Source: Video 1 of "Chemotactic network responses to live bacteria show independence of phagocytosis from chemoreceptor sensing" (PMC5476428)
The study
The authors use a two-chamber plate assay (Essen IncuCyte) to measure chemotaxis of growth-phase Dictyostelium toward pure chemoattractants and live bacteria, and separately measure phagocytosis, to examine how the two processes relate.

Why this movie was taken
It is the buffer control for the folate chemotaxis assay. About 1,000 to 3,000 growing cells (strain not stated for this movie, presumably wild type) are placed on a membrane with evenly spaced 8 µm pores at the base of an upper well; the bottom well holds phosphate buffer without chemoattractant. The membrane is imaged with a 10x objective at 22°C. Single greyscale panel, no fluorescence reporter mentioned. Red marks Dictyostelium scored as having passed through to the under surface. The paper says pores are shown in white; the blue circles on the regular grid appear to be software marks on the pores, but are not explained. Printed clock: day 0, 0:00 to 1:30 (h:min). Scale bar 600 µm; printed field 2.77 x 1.82 mm.

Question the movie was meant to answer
How many cells, if any, appear on the under surface of the membrane over 1.5 h when the bottom well holds only buffer?

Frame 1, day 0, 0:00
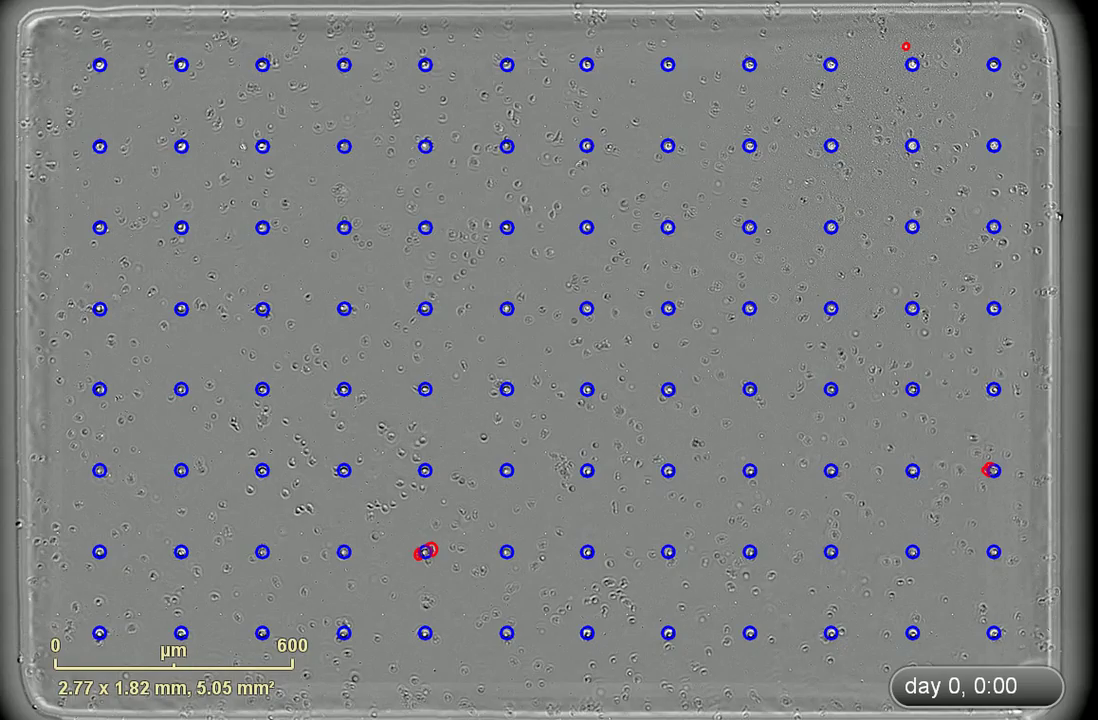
Growth-phase Dictyostelium amoebae are scattered over the upper face of a membrane, and the only way down is through 8 µm pores. The cells are somewhat wider than that, so one must push a pseudopod in and squeeze its body after it. They crawl by actin-driven pseudopods, with myosin II retracting the rear. In other work, growing cells sense folate released by bacteria through the G-protein-coupled receptor fAR1, which biases actin assembly up the gradient and so leads them to prey. Here the lower well holds only buffer, so no folate gradient should draw cells down. The movie therefore tests how often undirected crawling alone carries a cell into a pore and through it.

At time zero hundreds of cells lie fairly evenly among 96 pores about 200 µm apart, so most are many cell lengths from an exit. Some are round and others irregular or paired, as expected of recently settled amoebae, though one frame cannot show movement. Almost none are scored as crossed: red marks touch two pores, and a small one lies about 45 µm from its nearest pore. These may be early crossings, or cells or pore edges misread by the software; this sparse scoring is the baseline.

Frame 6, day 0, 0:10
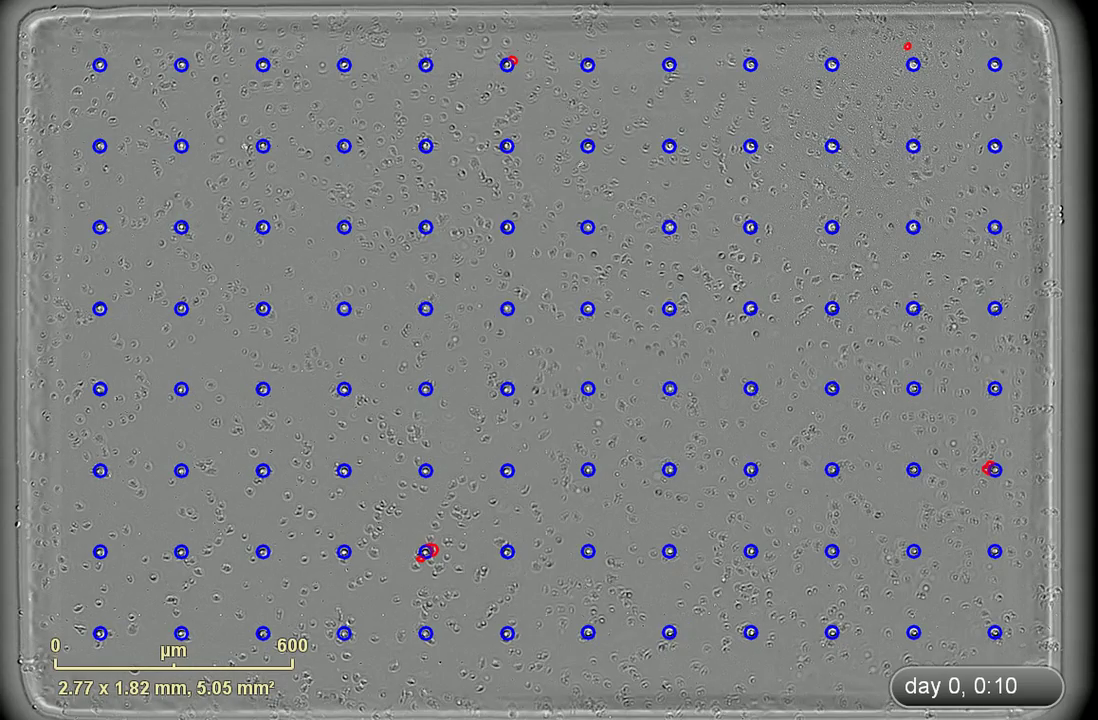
More amoebae are still reaching the upper face of the membrane: the population is about one and a half times as dense as ten minutes ago, including around the right-hand pores, so the first frame did not show the full starting population. Growing Dictyostelium take hours to divide, so this is probably sedimentation; a cell about 10 µm wide falls at a few µm per second, enough to cross a millimetre or more of fluid in this time. Cells coming into focus could add a little to the rise.

The extra cells have barely increased crossing, with only one new red mark, beside a pore in the top row. It may be a single amoeba that wandered through, but one frame cannot confirm that. The earlier marks, two of them on the same pore, have stayed in place. A crawling amoeba typically covers tens of micrometres in ten minutes, so these are more likely membrane features or stalled cells than fresh migrants.

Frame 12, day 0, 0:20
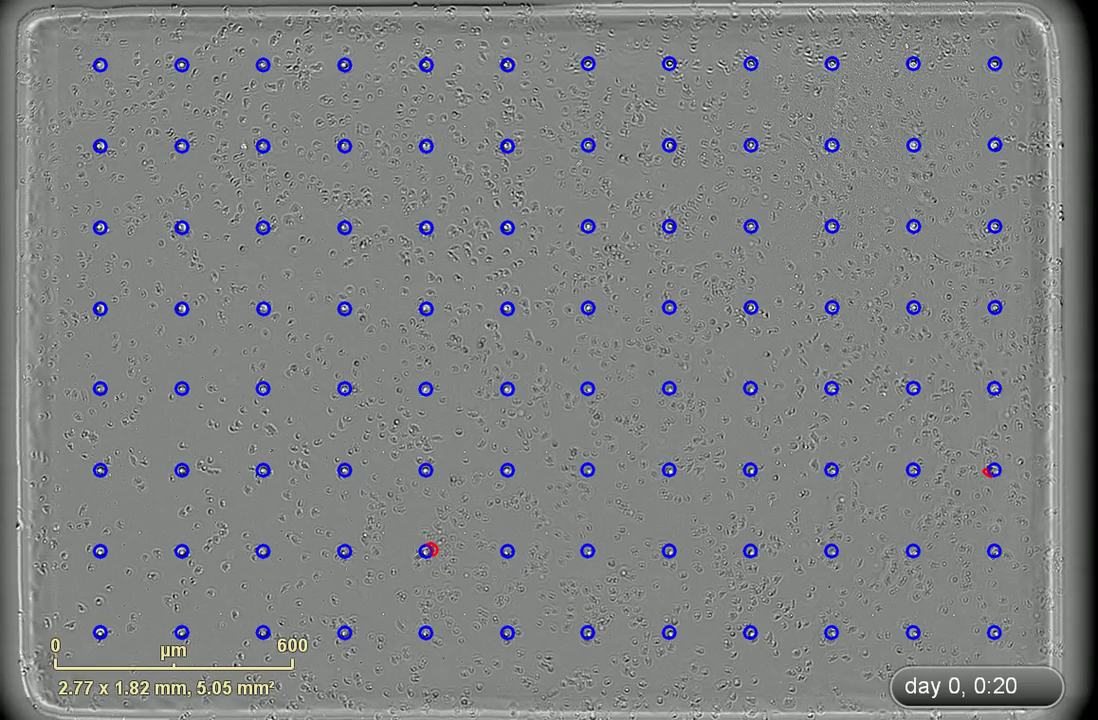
The amoebae keep crawling over the upper face without a net drift toward the pores, and no new crossing is scored in these ten minutes. Around the pores near the left wall, most single cells have changed position or shape, while a few small groups stay roughly in place with their members rearranged. That fits pseudopods extending in shifting directions, although ten-minute gaps prevent following individual cells. The population is about a fifth denser again, so late settling probably continues, more slowly than before. Even cells lying beside a pore are not being scored below it, so proximity alone rarely leads to passage.

The scored cells fall from five to two. The one beside the top-row pore has gone, so it was either a brief visitor, perhaps a cell that went back or detached, or a misread. The isolated call has also been dropped, but a small bright body still sits unmoved where it was, so that one was probably a speck on the membrane and never a crawling cell. The two remaining calls stay against the rims of their pores, as a stalled cell or a feature of the pore edge would.

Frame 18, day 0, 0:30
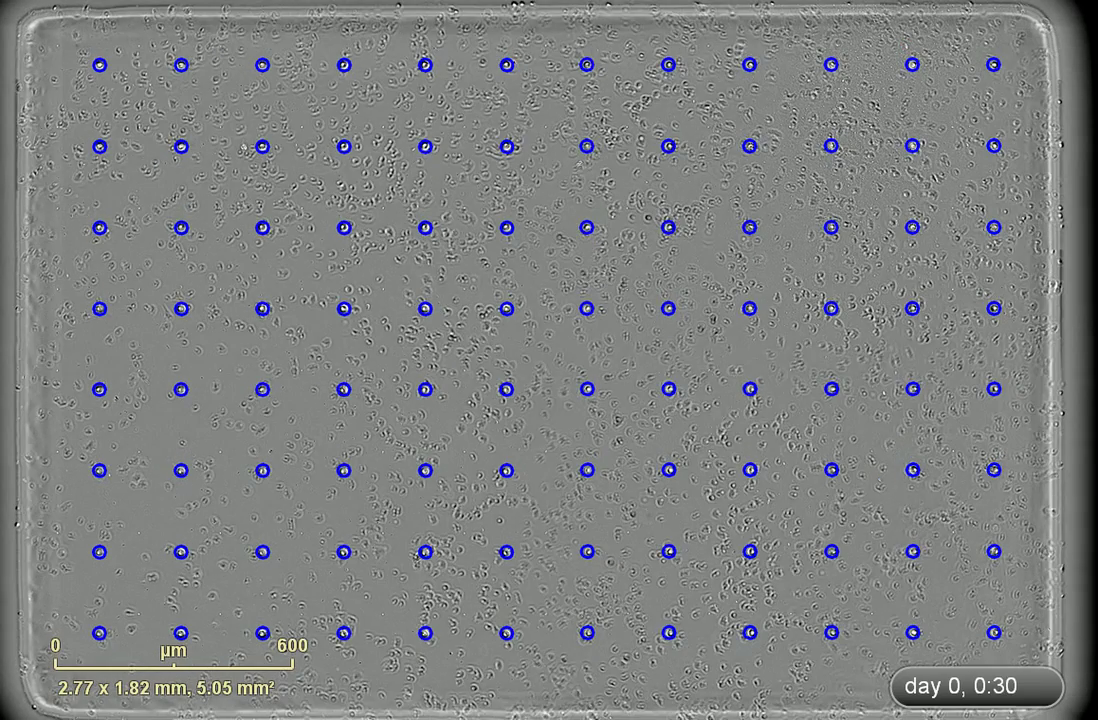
The amoebae are moving over the upper face without finding their way down: no cell is now scored on the under surface, although the population has grown by about another tenth and several cells lie right beside pores. Near the left wall almost every cell has a new position or outline, and loose groups have broken up or formed elsewhere, with no build-up around the pores. That fits pseudopods extended in directions unbiased by any gradient. Such groups probably reflect chance encounters and weak adhesion; in other work, cAMP-driven aggregation needs hours of starvation.

Both remaining red marks have gone. For twenty minutes each had stayed against one side of its pore, without a crisp cell body clearly beneath it and without moving off as a crawling cell would. They were therefore more likely pore edges, or cells stuck at a pore, sitting at the limit of what the software accepts, though a cell that went back or detached cannot be excluded. Either way, half an hour of undirected crawling has left no lasting scored crossing.

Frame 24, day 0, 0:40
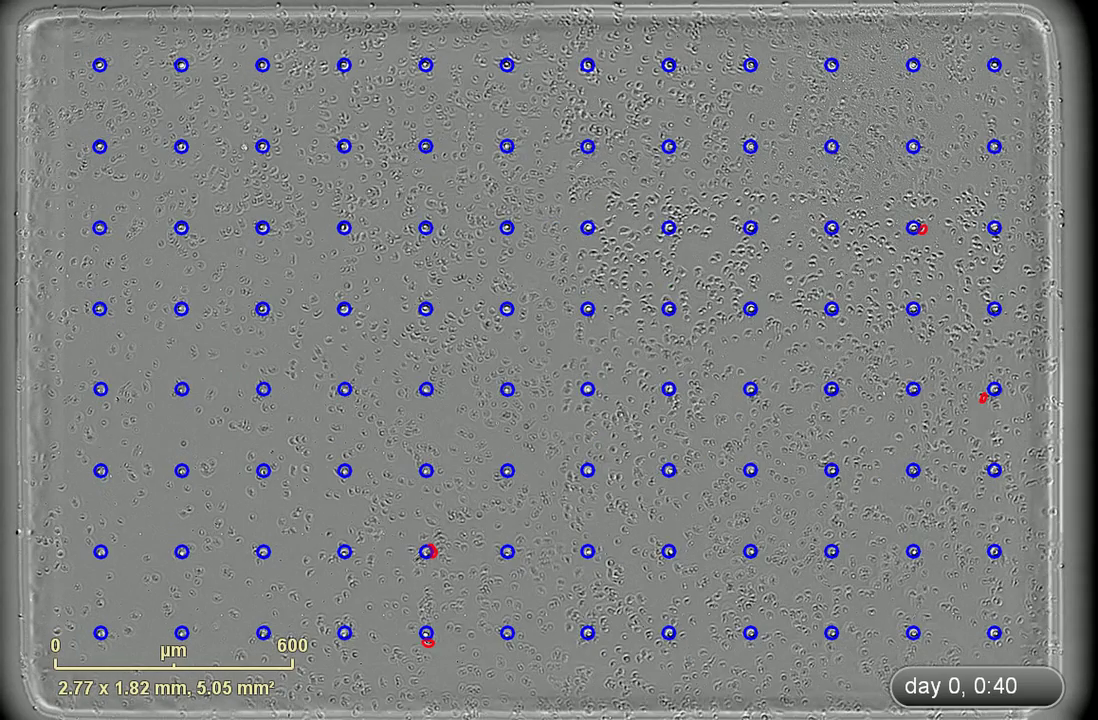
A few amoebae now appear to have found their way through by chance. Four marks are scored on the under surface where there were none at 0:30, each at a different pore: three beside or touching the pore and one roughly 35 µm from it. A cell that had squeezed through and begun crawling away could cover that distance within ten minutes. The one on the seventh-row pore is the exception: it sits at the same place on the pore rim as a mark scored there from 0:00 to 0:20, so it is more likely a returning call on the rim, or a cell stuck there, than a new arrival. That leaves three fresh candidates. The passage itself fell between frames, and sharper focus on many cells toward the right could have helped some calls there, so these remain provisional.

On the upper face, cells again change position and shape without gathering around pores, as expected if pseudopods are not steered toward an exit. The 8 µm openings make up only about 0.1% of the membrane area, so a randomly turning cell rarely meets one, and must then enter it rather than crawl past. Three or four scored cells among well over a thousand fits that low, undirected leak.

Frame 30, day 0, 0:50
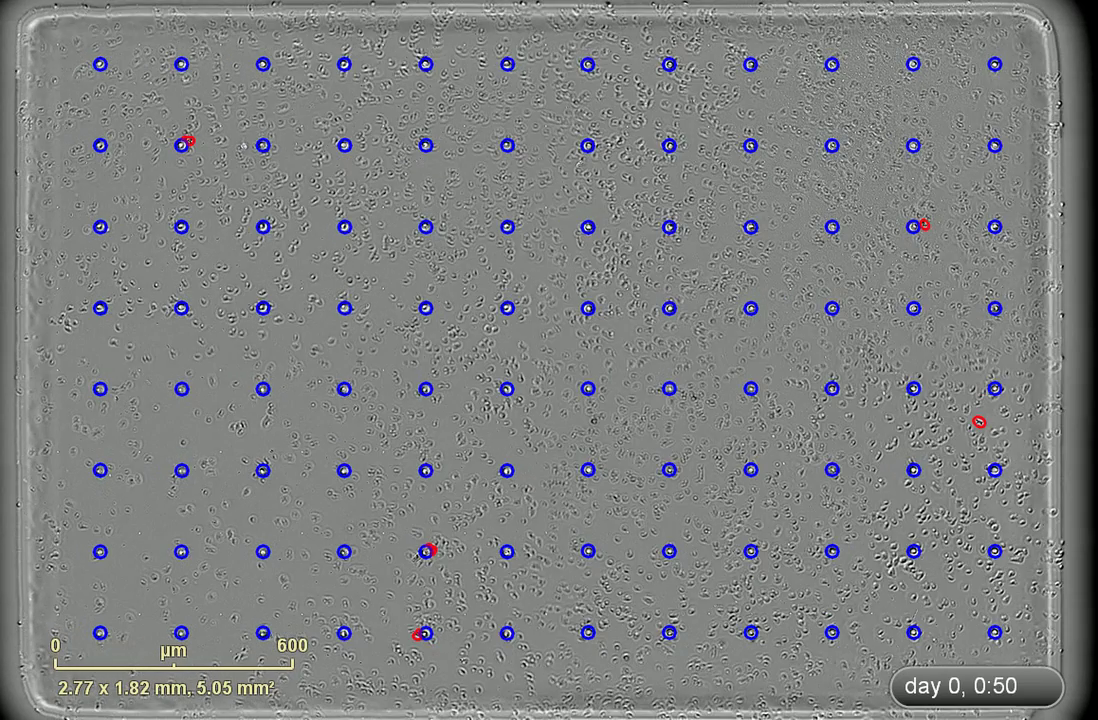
A small number of amoebae now look like real crossers: all four marks from 0:40 have a counterpart near the same pore, and a fifth has appeared beside a pore in the second row. Near the right wall, the mark that was already clear of its pore now encloses a crisp, elongated cell about 90 µm from it. If this is one cell, it made about 60 µm of net progress in ten minutes, or 6 µm/min, a normal crawling speed for Dictyostelium, so it has probably spread onto the under surface and is walking away. The lowest mark has shifted to another side of its pore. The one on the pore above it has barely moved and still sits where a mark sat in the first twenty minutes, so it is better read as a rim feature or a stuck cell than as a crosser.

One added mark among well over a thousand cells still fits rare chance passage. Upper-face cells keep rearranging without collecting at pores; their stronger relief at lower right is probably a focus change, not a response.

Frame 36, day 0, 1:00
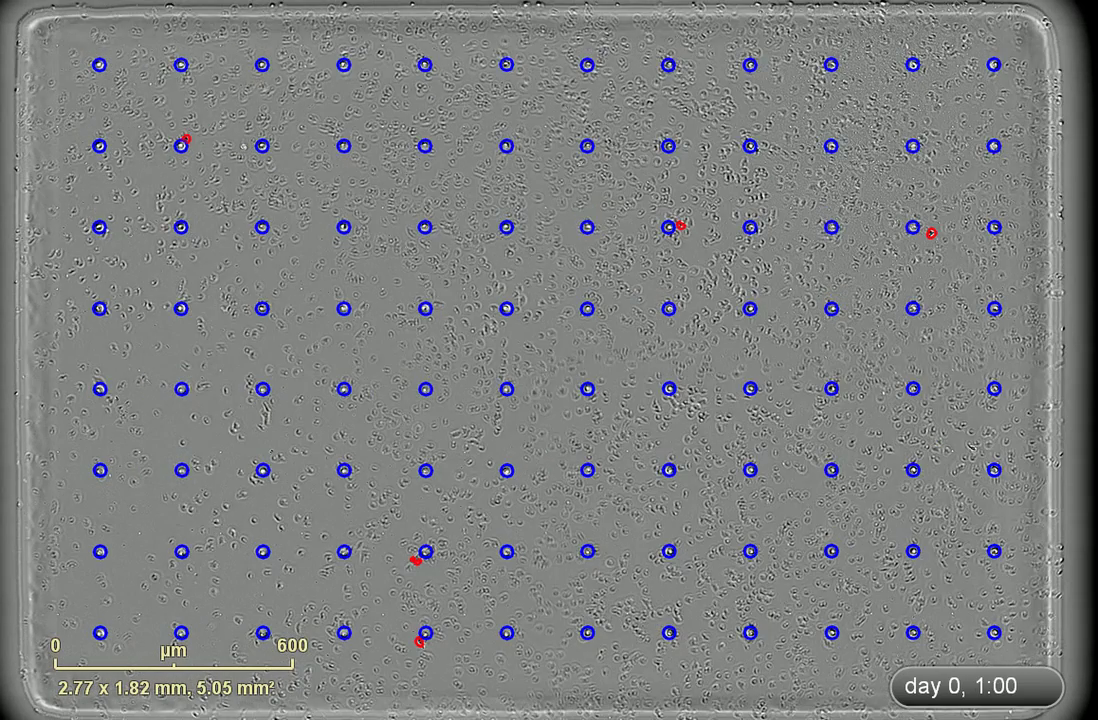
At least two or three amoebae below the membrane now behave like living cells crawling at random. In the third row, near the right wall, a marked cell has moved from about 30 to 50 µm from its pore, as one that has spread on the under surface would, and the mark at the bottom-row pore has shifted about 20 µm. The walking cell near the right wall is no longer scored, yet a crisp, elongated body of the same kind lies about 65 µm from where it was, unlike the softer cells around it. It has probably walked on at about 6 µm/min and been missed, so the score understates the cells below.

The marks at the second- and seventh-row pores are weaker evidence. The first has hardly moved from its pore, and the second has jumped to the opposite side, where a mark also lay at 0:00 and 0:10, so rim features or stuck cells may explain them. A fifth mark beside another third-row pore is probably a new chance passage. The total stays at five, while upper-face cells keep rearranging without gathering at pores, consistent with a slow, unguided leak.

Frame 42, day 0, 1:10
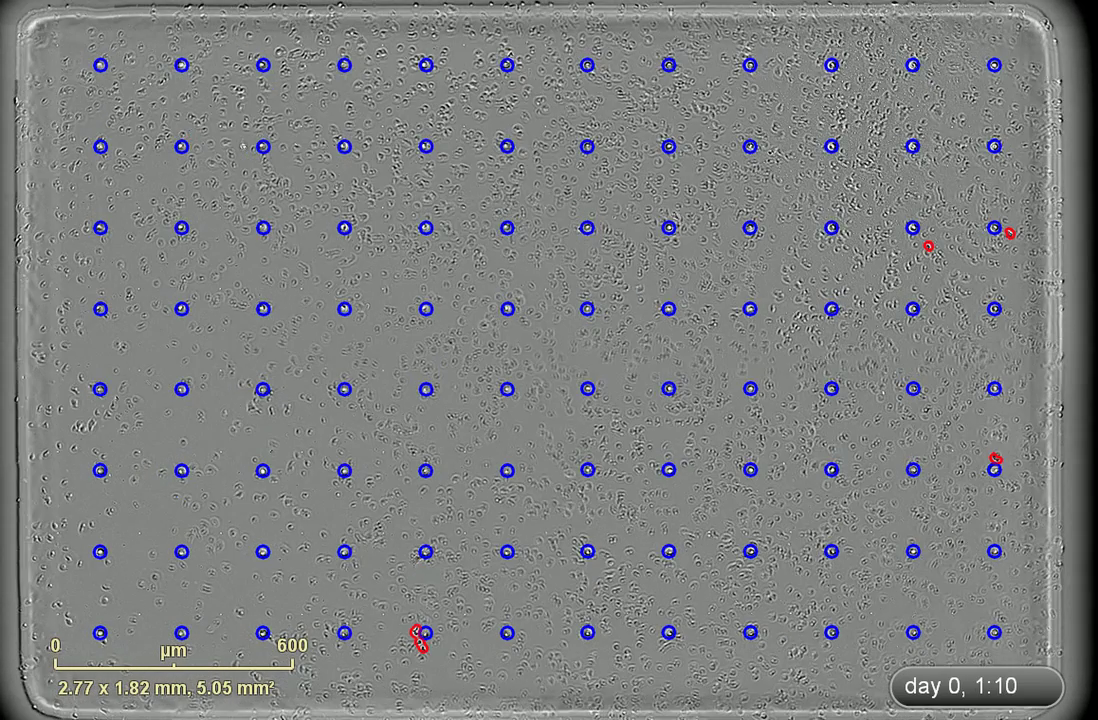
Chance passage still appears to supply only a handful of amoebae below the membrane. The score stays at five. In the third row, the marked cell near the right wall has moved about 30 µm and now lies about 60 µm from its pore, as expected of a cell crawling along the under surface at roughly 3 µm/min. The mark now beside the sixth-row pore at the right wall lies about 65 µm from the crisp unscored cell of 1:00, so it is probably the same walker, followed since 0:40 and passing a second pore, instead of a new arrival there.

The bottom-row pore now has two touching marks, and the lower one holds two separate crisp bodies, so two and probably three cells have come through it. Three marks have gone: two had stayed at the rims of their pores and were never convincing crossers, and the third, in the third row, had only just appeared. At a top-row pore a sharp body lies right beside the opening without being scored, so some crossers are probably being missed. One new mark lies beside a third-row pore in the rightmost column. Upper-face cells keep rearranging without gathering at pores, still consistent with unsteered crawling.

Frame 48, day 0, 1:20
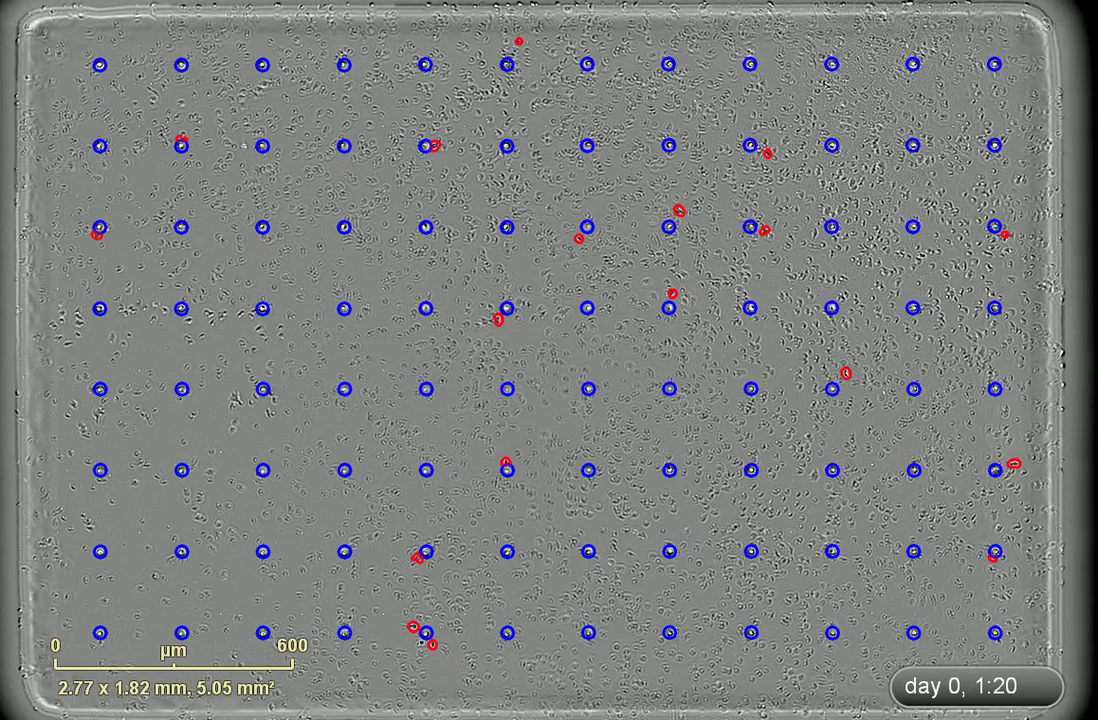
More amoebae now appear to have reached the under surface: scored cells rise from five to 18, spread over 17 pores across the membrane. Nearly all lie within about 50 µm of a pore, far closer than randomly misread upper-face cells would, which is where cells that have recently come through should be. Focus does not explain the jump, since cells around the pores are on average no sharper than ten minutes ago. Part of it is earlier crossers now detected: at the top row, a sharp body lay unscored beside the pore at 1:10. At several other newly marked pores no such body was visible then, so a good share are probably new arrivals. Unsteered crossing of single cells is irregular, and nothing here identifies a trigger.

The bottom-row pore has a cell on each side, about 65 µm apart, and a third crisp body between them that is not scored, so three cells are probably there. Near the right wall the walking cell beside the sixth-row pore has moved about 45 µm. The third-row crosser is no longer scored, but a sharply contrasted body lies close to its last place and may be the same cell. Even so, only about one percent of the cells are scored below, and those above still do not gather at pores.

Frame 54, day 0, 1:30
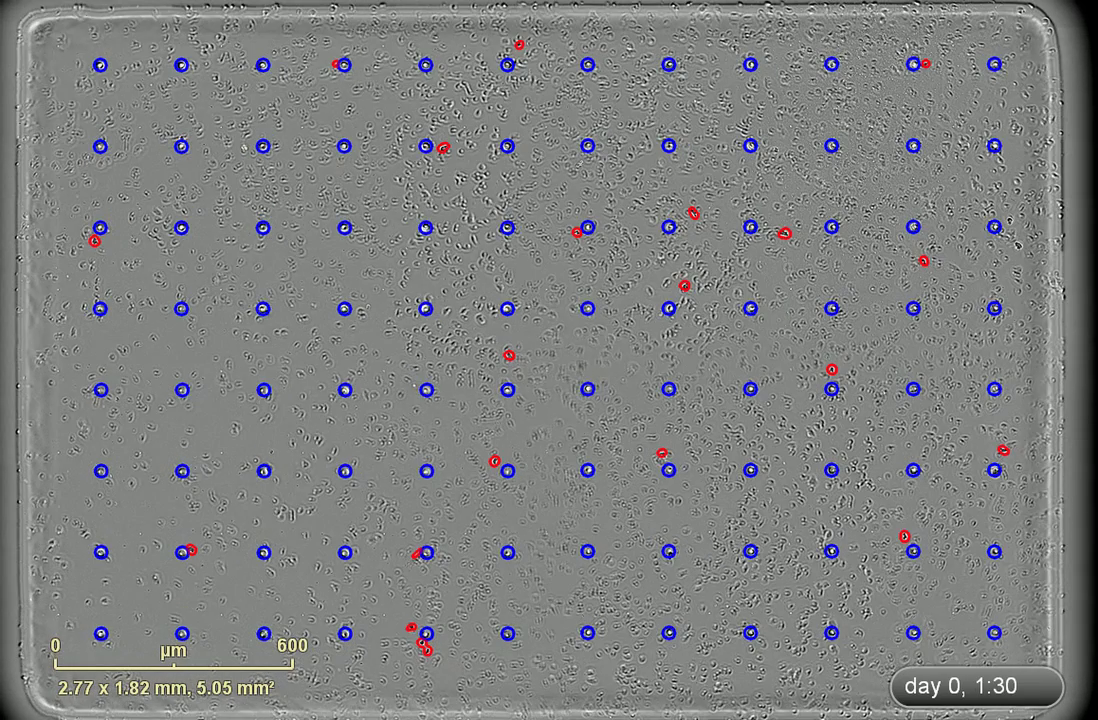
A small population of amoebae now seems to be living and crawling on the under surface. The score rises only from 18 to 21, but about 13 of the previous marks have a counterpart within roughly 50 µm, implying net progress of up to about 5 µm/min. Two third-row cells have moved farther from their pores, to about 70 and 85 µm, while the fifth-row one has shifted mainly sideways. Such mixed directions fit random crawling after passage. The third-row crosser near the right wall is scored again, now about 90 µm from its pore, so it was probably missed at 1:20 and had not left.

Most of the 1:20 detections therefore look real, although when each cell crossed remains uncertain. Several marked cells stay crisp while their neighbours are soft, consistent with their lying in a different plane. Five marks have no successor, but beside the rightmost third-row pore two equally crisp, dark bodies lie unscored, so some of that loss is missed detection. The bottom-row pore now has three marks, each with its own dark body, matching the three cells probably there ten minutes ago.

After 1.5 h, undirected crawling has left about 20 scored cells below, about one percent of the population. Cells above remain spread rather than collected at pores, as expected without a folate gradient.

